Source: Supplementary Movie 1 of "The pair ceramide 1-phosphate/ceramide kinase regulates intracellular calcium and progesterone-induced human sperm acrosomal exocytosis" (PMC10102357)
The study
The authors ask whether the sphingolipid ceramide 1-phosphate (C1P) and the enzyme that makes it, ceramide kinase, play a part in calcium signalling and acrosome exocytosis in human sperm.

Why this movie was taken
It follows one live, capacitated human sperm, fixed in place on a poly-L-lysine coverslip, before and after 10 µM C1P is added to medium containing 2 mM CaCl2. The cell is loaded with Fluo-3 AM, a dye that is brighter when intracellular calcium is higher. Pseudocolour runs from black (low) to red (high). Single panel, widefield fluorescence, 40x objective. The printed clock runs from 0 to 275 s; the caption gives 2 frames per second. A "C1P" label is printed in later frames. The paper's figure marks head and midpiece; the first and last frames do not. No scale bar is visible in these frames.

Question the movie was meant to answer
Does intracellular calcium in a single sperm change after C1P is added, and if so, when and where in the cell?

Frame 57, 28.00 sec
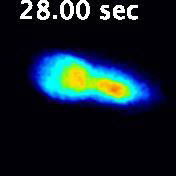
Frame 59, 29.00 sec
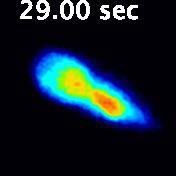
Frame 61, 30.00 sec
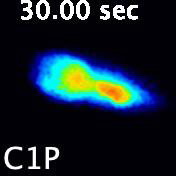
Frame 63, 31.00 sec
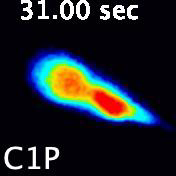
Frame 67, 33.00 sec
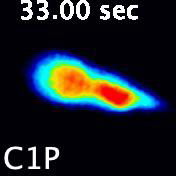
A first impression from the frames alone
Wide beating stops about 4 s before the main calcium rise. Seen: the midpiece last swings at about 36 s, a small shared dip in signal occurs at 36.5 s, and the large rise follows at 40 to 40.5 s. The midpiece then keeps one angle, inside its former range, to the end. The order runs against the simple account in which the large rise stops the flagellum. Inference: C1P or the smaller first step may have altered the flagellum directly, calcium may have risen first in distal flagellum that cannot be seen, or a mechanical event may have pressed the cell onto the poly-L-lysine and also helped to trigger calcium entry. The near coincidence of arrest and dip makes the mechanical account a serious one.

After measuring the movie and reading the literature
Sperm stops waving during a field-wide disturbance
One glued-down human sperm stopped swinging its midpiece 4 seconds before its biggest calcium rise, but it stopped within half a second of a disturbance seen in all three of the paper's cells and 5 seconds after its signal had first risen, so the order cannot say what stopped it.

What caused the arrest cannot be tested here: there is no vehicle movie, no calcium-free movie and no fast imaging of the flagellum. What follows separates the event, which is seen, from its cause, which is inferred from one cell.

The event is real. Before C1P the midpiece swings over about 20 px, with a mean change of 7 px per frame. Its last large move is between 35.5 and 36.0 s; after 36.5 s, 99.6% of steps are under 1 px, against 15% before C1P. The steep signal rise comes at 40-40.5 s after a slow upturn from 38-39 s. Wide swinging stops about 4 s before the main rise.

The order does not make the arrest independent of calcium. The signal had already stepped up at 30.5-31 s, 5 s before the arrest, and by 32.5 s the swing was smaller and confined to one side of its range. The arrest precedes only the second rise.

The other movies show a confounder. A blind scan finds two events shared by movies 2 and 3 in the whole recording, at 30.5-31 s and 36.5 s. All three cells drop at 36.5 s, and the apparent shifts at the first event reverse at the second. The arrest falls within half a second of the second. C1P was microinjected; reading the interval as the injection, by flow, pipette or focus, is inference.

The counts limit this account. Only 1 of 2 swing losses coincides with a shared event, and only 1 of 2 shared events stops the main cell. The main movie does not clearly share the flicker that links movies 2 and 3. I therefore give mechanical settling 45% and a calcium-dependent stop 33%.

Movie 2's midpiece swing dies away from about 12 s, before C1P and before any large rise, though gradually and while its signal creeps up about 8%. Swing loss in this preparation thus does not need C1P, in 1 of 2 swinging cells. Its distal tail stays a smear until addition, then becomes a narrow bright line within a second: a real distal arrest or refocusing, which these movies cannot separate.

That strong calcium rises reduce sperm movement is known. The paper does not mention movement, and Fig. 2A,D skip from 33 to 41 s. The useful point is a caution: these single-cell movies contain shared events at 31 and 36.5 s that may not be all cell biology.

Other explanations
1. Calcium, or C1P through calcium, from the first step, about 33%. For: the signal rose by 31 s, 5 s before the arrest, and mostly persists in all 3 cells after 36.5 s; the swing shrank by 32.5 s. Movie 2's dim tail smear (half-width 22-30 px averaged over 20-30 s; 18-30 px frame by frame) became a bright narrow tail (14-15 px) within 0.5-1 s of addition, as if distal beating stopped. High calcium is known to stop sperm. Against: the step coincides with displacement or refocus, so its calcium share is unknown, and movie 3's tail blurs at the same moment. Main kept swinging for 5 s with the signal raised.
2. Spontaneous sticking unrelated to addition, about 13%. For: movie 2 loses its swing before C1P (step sd 8.3 deg at 0-10 s, about 1 deg at 16-22 s). Limits: its decline is gradual, with 2-3 px steps until 21.5 s, and its index rises about 8% meanwhile (0.065 to 0.070), so it is not a strictly calcium-free case. Against: main's coincidence at 36.5 s.
3. Direct, calcium-independent C1P action, about 4%. It would need no calcium rise before the arrest, and the first step, unless wholly optical, speaks against that.
4. Unseen distal beating continues, about 4% as the whole account; compatible with the others. Movie 2 at 20-30 s has a nearly still midpiece and a smeared tail.
5. Splice, repeat or aliasing, about 1%: frames keep changing, and the quiet lasts to the end.

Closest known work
Nearest, PMC9570455 (opened at passages): in human sperm, ionophore or combined agonists that strongly raise calcium lower all motility measures. Same: high calcium goes with less movement. Differs: population data, no C1P, no order in time in single cells.
PMC5024339 (opened at passages): states that ionophores stop sperm movement reversibly. Differs: mouse, drug, population.
PMC8812456 (opened): calcium spikes go with behaviour changes in free-swimming human sperm; it cites Harper 2004 for beating changes in immobilised cells and Torrezan-Nitao 2020 for oscillations starting in the flagellum (neither opened). Differs: progesterone, free cells.
PMC8347727 (opened at passages): heads on poly-L-lysine with motile tails out of focus. Same preparation; progesterone, no arrest in the passages read.
No paper on C1P and flagellar arrest turned up. What is left as new is one unexplained arrest in one C1P-treated cell, confounded by a shared disturbance.

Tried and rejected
Repeated or spliced frames: none. Saturation hiding motion: ridge and equal-area angle measures agree, and the arrest comes when few pixels are saturated. A chance quiet spell: longest earlier run 3 steps. One recording for all three movies from shared jitter: supported for movies 2 and 3, not for the main movie; shared position jitter absent. Blind search for shared events: only 30.5-31 and 36.5 s; movie 2's jump at 104.5 s is its own. Absolute calcium calibration was not attempted. A search for flow-evoked calcium in sperm gave nothing relevant.

